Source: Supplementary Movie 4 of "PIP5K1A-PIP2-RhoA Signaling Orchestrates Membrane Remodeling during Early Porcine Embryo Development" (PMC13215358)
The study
The authors deplete, overexpress or mutate PIP5K1A, an enzyme that makes the membrane lipid PIP2, in parthenogenetically activated (unfertilised) pig embryos, and film the plasma membrane and cell division.

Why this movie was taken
It belongs to the tests of PIP5K1A domains. Embryos were injected with mRNA for PIP5K1A K365N/K366N-mCherry (red/orange), mutated at two lysines in the activation loop, and PH-PLCD1-eGFP (green), a PIP2 probe. Each panel shows green, red and, in A, B and D, merge at right; C has a small whole-embryo view at left, then enlarged green and red views. Rows are two optical slices, probably 1 = centre and 2 = top of a flattened embryo. A: interphase. B: during cytokinesis. C: excess mutant expression. D: another embryo expressing both. No wild-type control is shown. Clock in minutes:seconds according to the legend; A, C and D end at 09:50, B at 06:00. Panels may not play simultaneously. Scale bar 25 µm.

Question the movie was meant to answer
Where are the mutant protein and the PIP2 probe, and do their distribution and the cell surface change over time in each condition?

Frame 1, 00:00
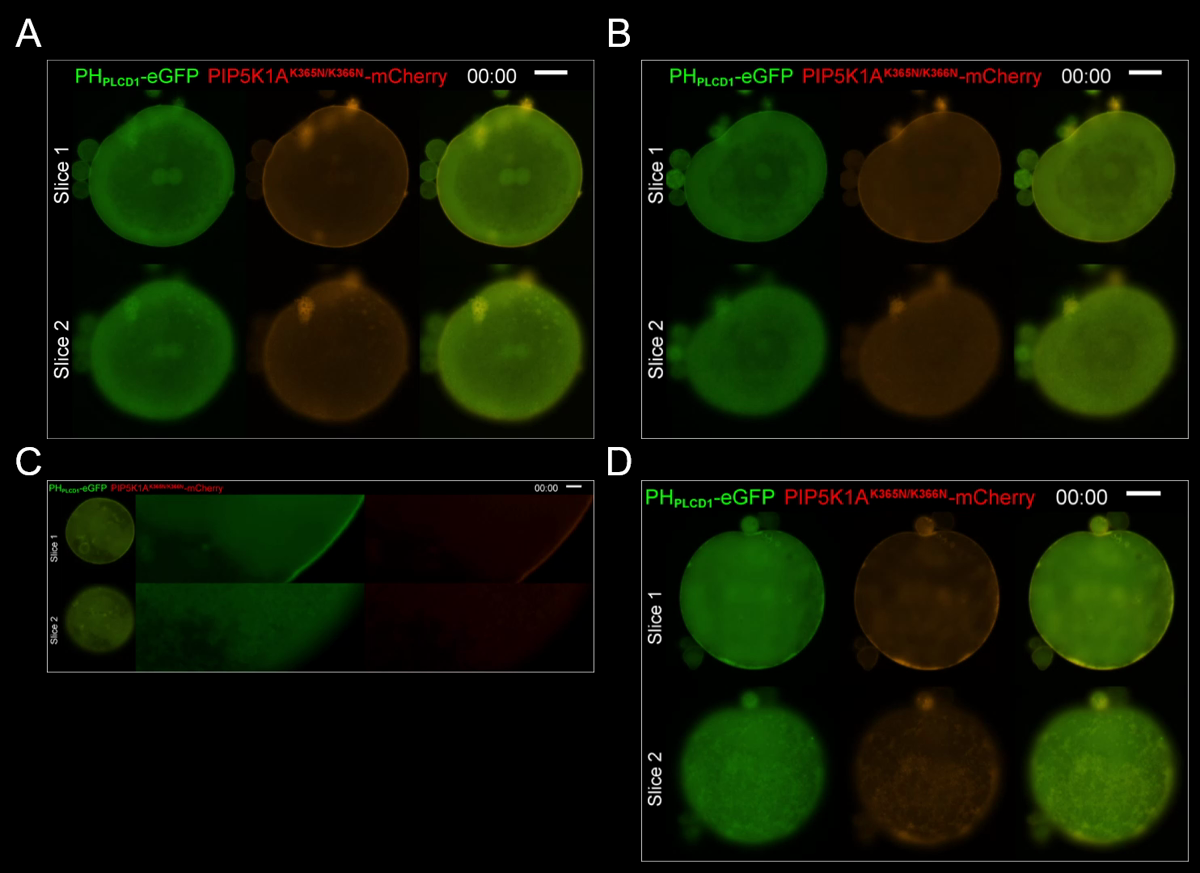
These are one-cell pig parthenotes, whose plasma membrane overlies an actin-rich cortex. PIP5K1A normally phosphorylates PI4P to make PIP2, a lipid that recruits and regulates cortical actin and membrane-bending proteins. PH-PLCD1 binds the PIP2 headgroup, so its membrane enrichment reports accessible PIP2, while unbound probe fills the cytoplasm. In other cells, the paired activation-loop lysines help the kinase hold onto the plasma membrane, so the movie tests whether losing them displaces the enzyme or alters PIP2 and the cell surface.

At the start, the mutant is not wholly lost from the membrane: in A it lines the cortex as a thin, nearly continuous rim, whereas the PIP2 probe is mostly cytoplasmic, with two paired central bodies, probably pronuclei, holding extra probe. The embryo in B has an asymmetric outline but no clear furrow yet. In C, both proteins mark the membrane at the enlarged edge, and the upper slice is nearly smooth. D differs: both proteins form uneven rim segments and, over the upper surface, many small patches, suggesting membrane folds or clustered domains. Small attached bodies are probably polar bodies or fragments. Without a wild-type control, weakened binding cannot be judged, and residual targeting could involve endogenous kinase.

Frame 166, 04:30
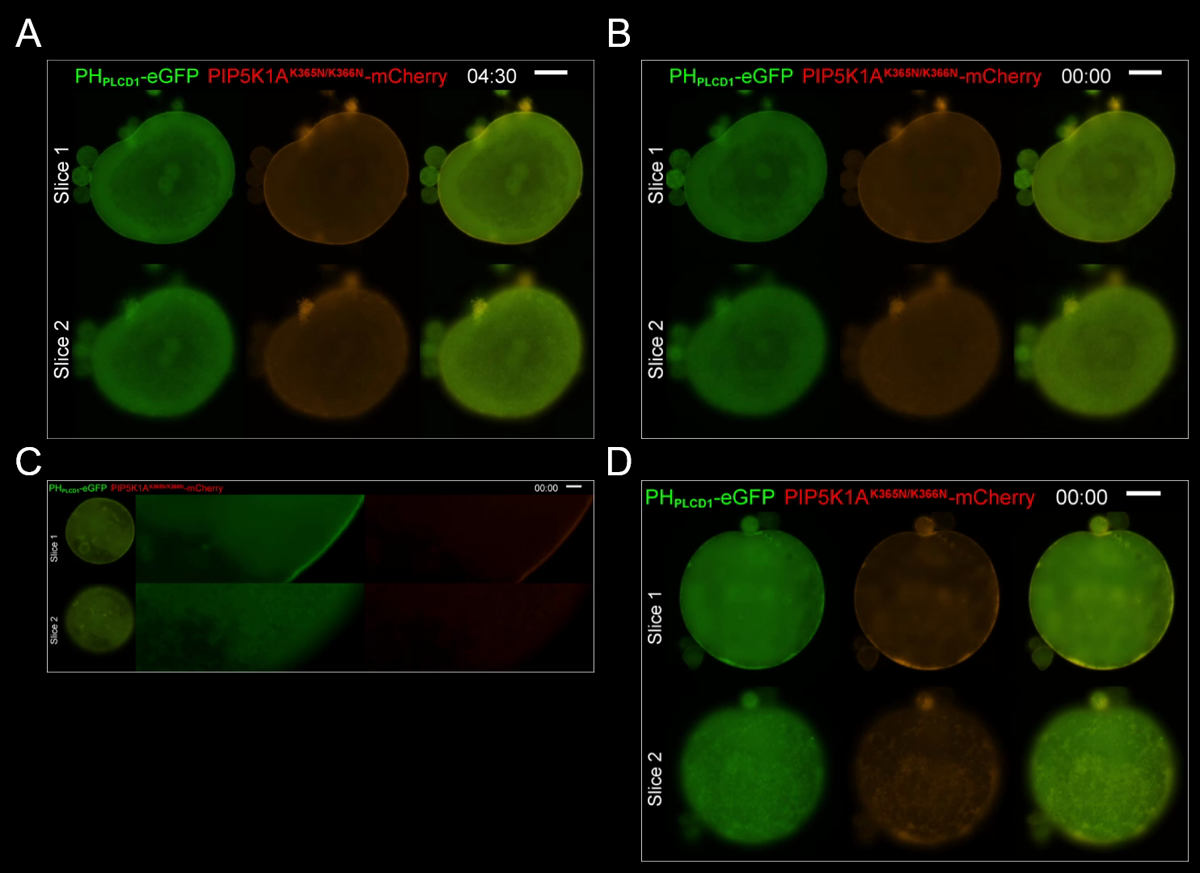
Only the embryo in A advances here. It reshapes its cortex without dividing: the side beside the upper attached fragment flattens and draws in early, leaving a lopsided, oblique outline by about 02:10 that then largely persists. This is probably uneven cortical actomyosin tension, or pressure from the fragment. It is not a cleavage furrow, because the dent is on one side only and the probable pronuclei remain paired and intact.

That pair lies level until about 01:30, then swings through roughly 60 degrees to a steep diagonal while staying in contact. Microtubules or cytoplasmic flow could turn them as a unit, although cell rotation could contribute.

The mutant still lines the membrane as a thin rim, but its excess over the adjoining cytoplasm falls from about 40% to 27%. Because that cytoplasm does not dim, general bleaching is a poor explanation; the mutant may be slowly leaving the membrane, or the edge may be reshaping within the slice. The PIP2 probe remains mainly cytoplasmic and nuclear, with no new membrane patches or ruffles, so the mutant at the membrane has not visibly raised surface PIP2. B's starting embryo closely resembles A now, so it may be the same embryo later.

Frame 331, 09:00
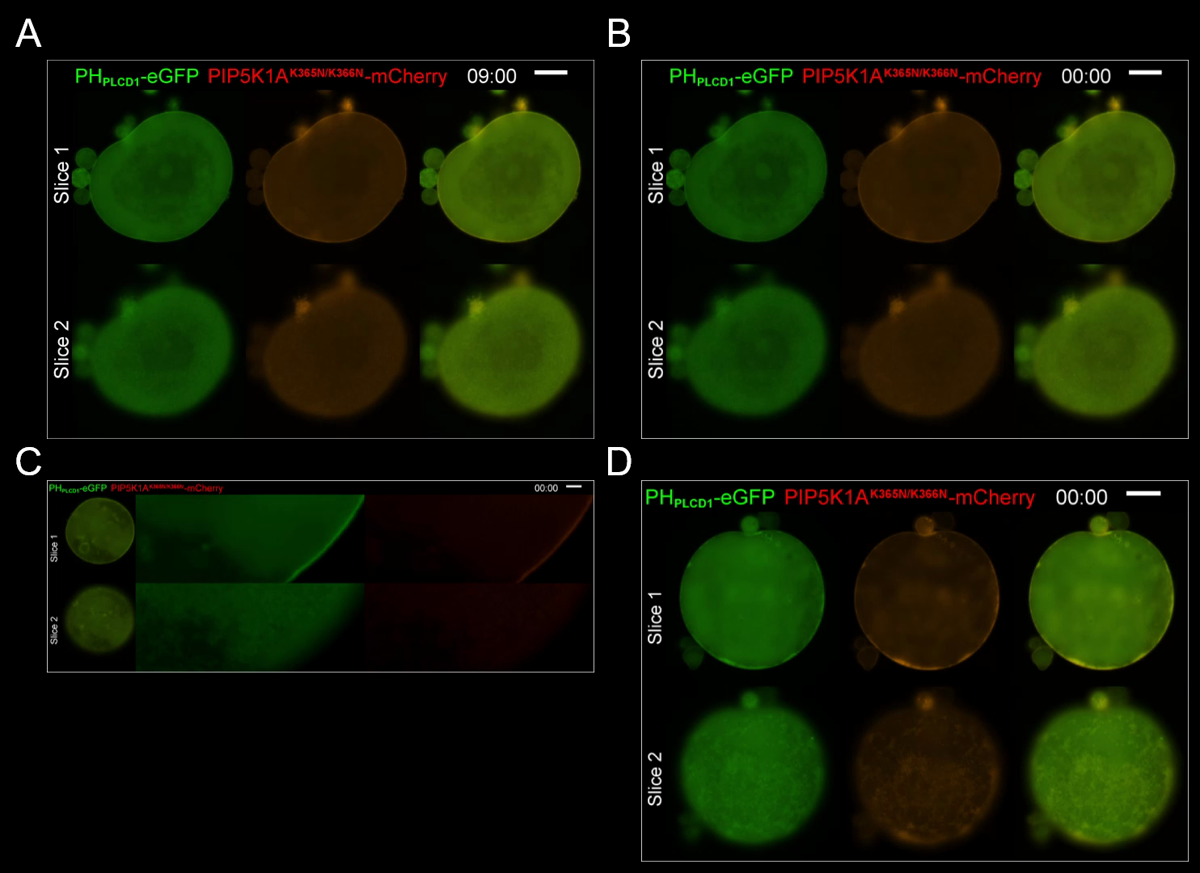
The embryo in A abruptly loses its visible pair of pronuclei near the end of this interval, for a reason that stays open. The probable pronuclei remain in contact, pass upright by about 07:40 and swing slightly back. At 08:20 one body shrinks, then the other, and by 08:40 both have almost gone from both slices. By 09:00 a single compact body, about 9 µm across and rich in probe, sits in the same place.

The surrounding cytoplasm keeps its texture, so the whole embryo did not jump out of focus. Nuclear envelope breakdown could release the probe, but a compact body back within about 20 clock units is hard to fit to a complete mitosis. The pronuclei may instead have moved along the viewing axis, with one coming back into the slice, or regrouped into one nucleus.

The cortex does not join in: the lopsided outline persists with no furrow. The mutant rim keeps weakening, to about 15% above the cytoplasm beneath it, while that cytoplasm stays equally bright. The PIP2 probe remains mostly cytoplasmic without surface patches, so the nuclear change comes with no visible surge in surface PIP2. B's starting embryo, with its similar single centre, now fits even better as the continuation. B, C and D have not started.

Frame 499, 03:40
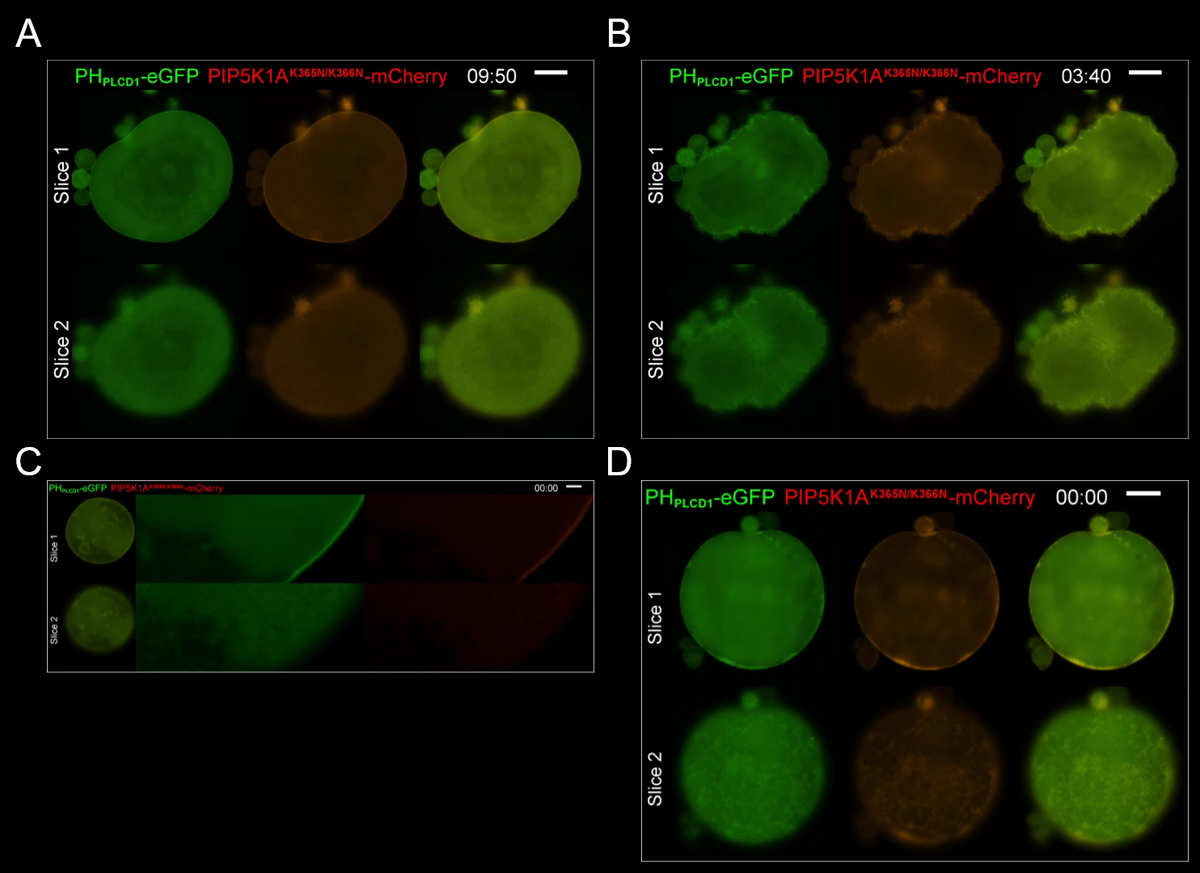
The embryo in B abruptly becomes contractile, probably passing through mitosis into early cytokinesis. In A the single central body grows until 09:50, and A's last view matches B's first almost exactly, so B very probably continues the same embryo. Until about 02:10 in B its outline is smooth and one rounded body, probably nuclear, stays at the centre with extra PIP2 probe but little extra mutant. From 02:20 that sharp body gives way to a wider glow that now contains both proteins. Nuclear envelope breakdown explains this best, because the mutant gains access at the same moment.

By 02:40 the cortex dents beside the upper fragment, and by 03:40 the cell is elongated and scalloped all round, without a completed furrow. In the upper slice, fine lines of both signals radiate from the central glow toward the cortex. They are probably tracks along microtubules, with organelle-poor cytoplasm or membrane around the spindle, but tubulin is not labelled.

The ruffles probably form as cortical actomyosin contracts and throws slack membrane into folds. The mutant and the PIP2 probe now share bright rim patches in both slices, so the mutant is still at the membrane. Folding alone could brighten them, but local PIP2 enrichment is also possible. C and D have not started.

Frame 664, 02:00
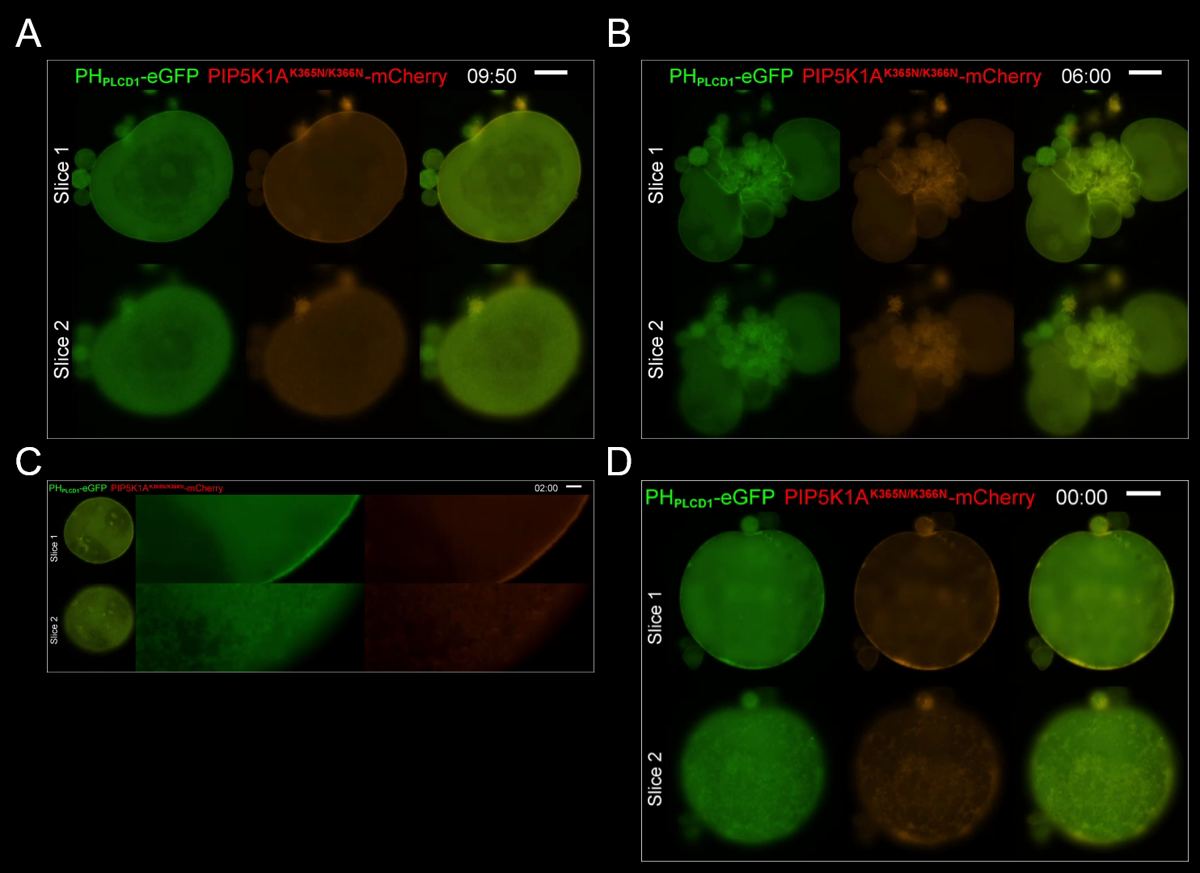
The embryo in B divides its nucleus and cleaves, throwing large amounts of membrane into the division plane. It lengthens with pleats all round by 04:20. At about 04:30 a small round body rich in probe appears in one half, and by 04:50 another appears in the other; these are probably re-formed daughter nuclei, and they stay one in each main lobe. From about 04:50 a furrow cuts in from both sides, lined with deep, regular folds rich in both proteins, while the lower lobe bulges into smooth blebs. By 05:50 two main lobes flank a crowd of folds and small rounded bodies. The contractile ring probably gathers slack membrane there, and pressure inflates blebs where the membrane detaches from the cortex. Stacked membrane could explain the brightness without extra PIP2, and complete separation is not shown. Mutant kinase clearly does not prevent furrowing, though endogenous enzyme may help.

In C, the mutant signal strengthens by 02:00, probably from continued translation, while both proteins still mark the edge. The upper slice becomes grainier but has no clear ruffles.

From probable nuclear breakdown to furrow takes about 02:30 on this clock. A bovine zygote was shown ingressing 140 min after breakdown (PMC8563290), so the clock is probably hours:minutes. D has not started.

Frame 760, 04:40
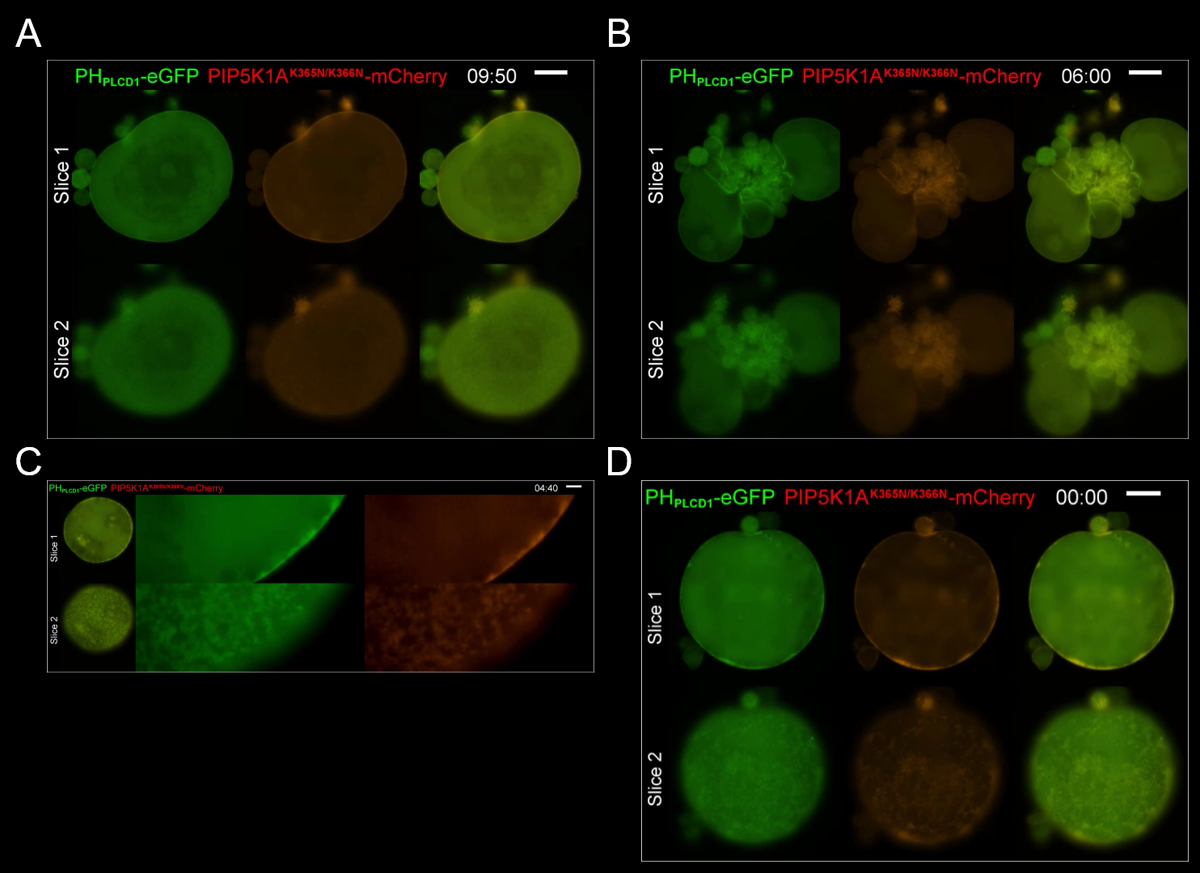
The embryo in C reorganises its surface as both injected proteins accumulate, without dividing. Mutant signal nearly doubles and the PIP2 probe rises by about half, as continued mRNA translation would produce, which is easier to reconcile with a clock in hours:minutes. From about 02:50 the fairly even rim breaks into bright beads and short segments shared by the mutant and the PIP2 probe. Over the upper surface, faint grain coarsens by 04:40 into a mottled meshwork of patches in both signals.

These are probably short membrane folds, seen edge-on at the rim and from above in the upper slice, or clustered PIP2-rich domains. Stacked membrane alone could brighten both proteins. The timing fits high mutant levels promoting the change, through residual kinase activity, partnership with endogenous enzyme, or membrane binding itself. The rising probe, which can mask PIP2 from its normal partners, and cell-cycle progression could also contribute. The embryo stays round and unfurrowed, unlike B, and its surface now resembles D's start. D has not started.

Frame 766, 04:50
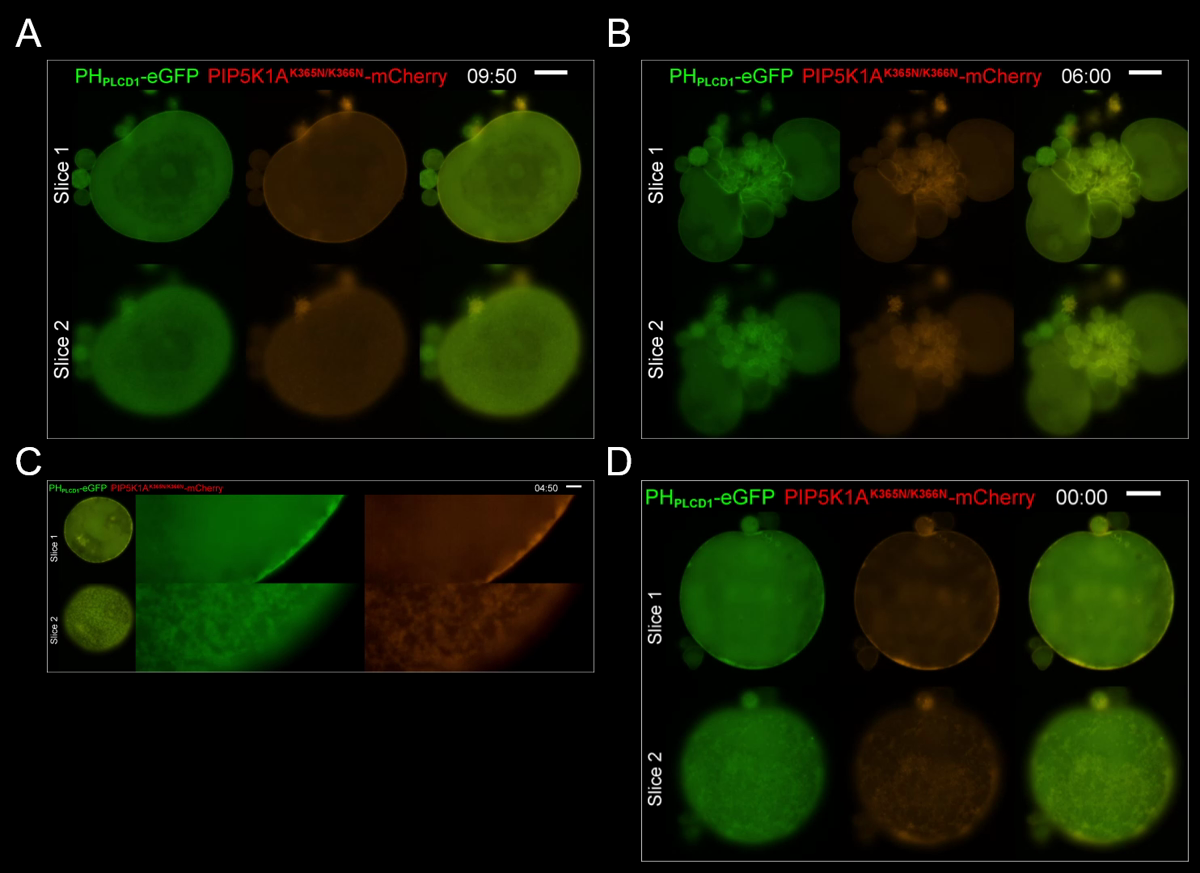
The embryo in C keeps its patchy surface over this single step, with only part of the pattern rearranged. Over the upper surface, the mutant and the PIP2 probe still form a shared mottled meshwork, and most patches can be matched from one time point to the next, although some fade, shift or join. At the edge, the bright beads have run together into a slightly more continuous rim.

That partial turnover is no faster than in the preceding step, so the folds or PIP2-rich domains probably remodel gradually with the cortical actin beneath them, rather than being fixed protein aggregates or vanishing within a step. The patches also look a little softer and overall signal rises, so a small focus change could explain part of the difference. Because both proteins change together, the step cannot show whether the kinase or the membrane shape leads. The cell remains round and unfurrowed, and D has not started.

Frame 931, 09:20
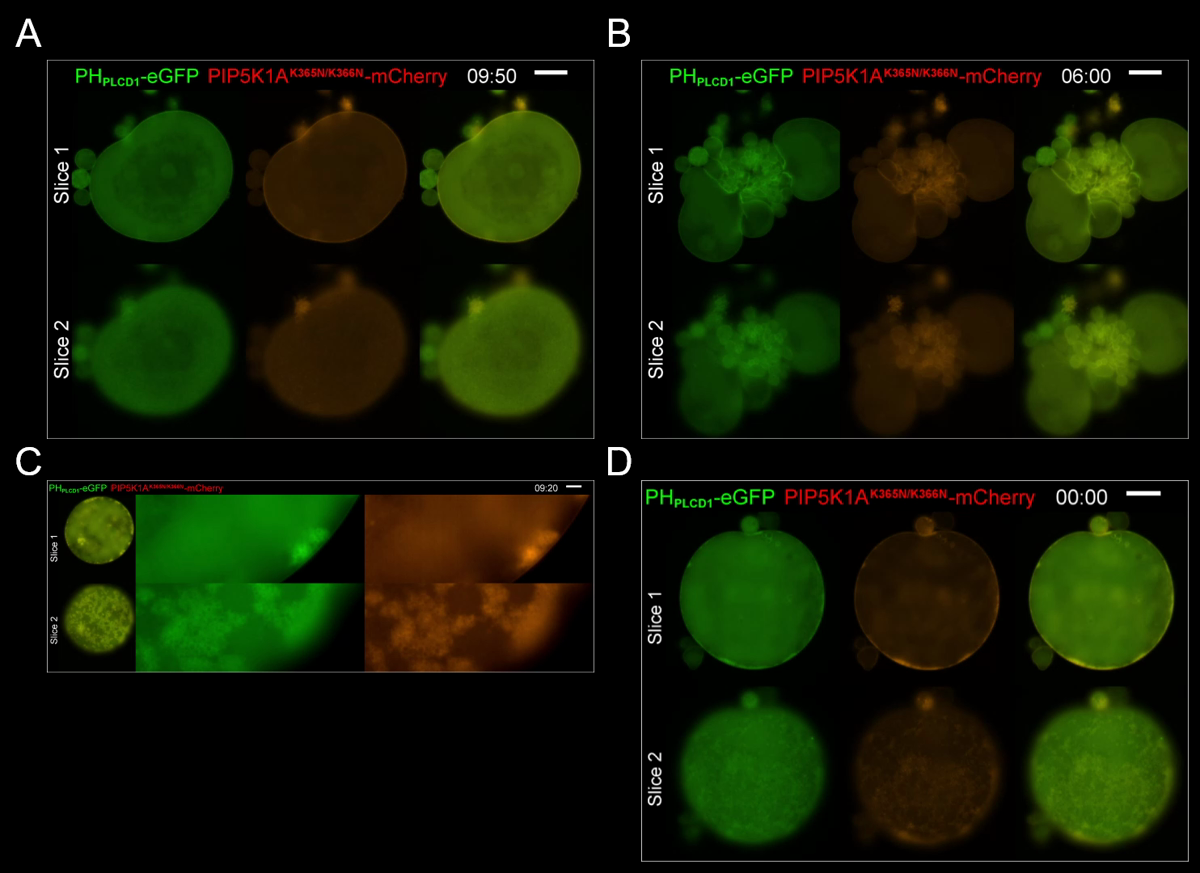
The embryo in C gathers its scattered membrane patches into a few large islands while remaining round and unfurrowed. At the edge, the small beads collect by about 07:10 into two bright patches, which fuse by about 08:40 into one that thickens inward, while the rim on either side becomes faint. Over the upper surface, the fine meshwork coarsens into lobed, granular islands separated by smooth areas poor in both the mutant and the PIP2 probe.

The inward depth suggests densely folded or invaginated membrane, or bubbles and vesicles packed just beneath it, rather than a flat lipid domain. Local PIP2 could recruit actin and membrane-bending proteins that draw in more membrane and kinase, a self-reinforcing process, but this is a guess. Stacked membrane still explains much of the shared brightness. Signal from both proteins continues to rise, the mutant's faster, so high expression again accompanies remodelling without proving cause. The islands become more stable as they grow: by about 08:00 the pattern persists over several time points, whereas the earlier fine meshwork was largely rearranged in that time. D has not started.

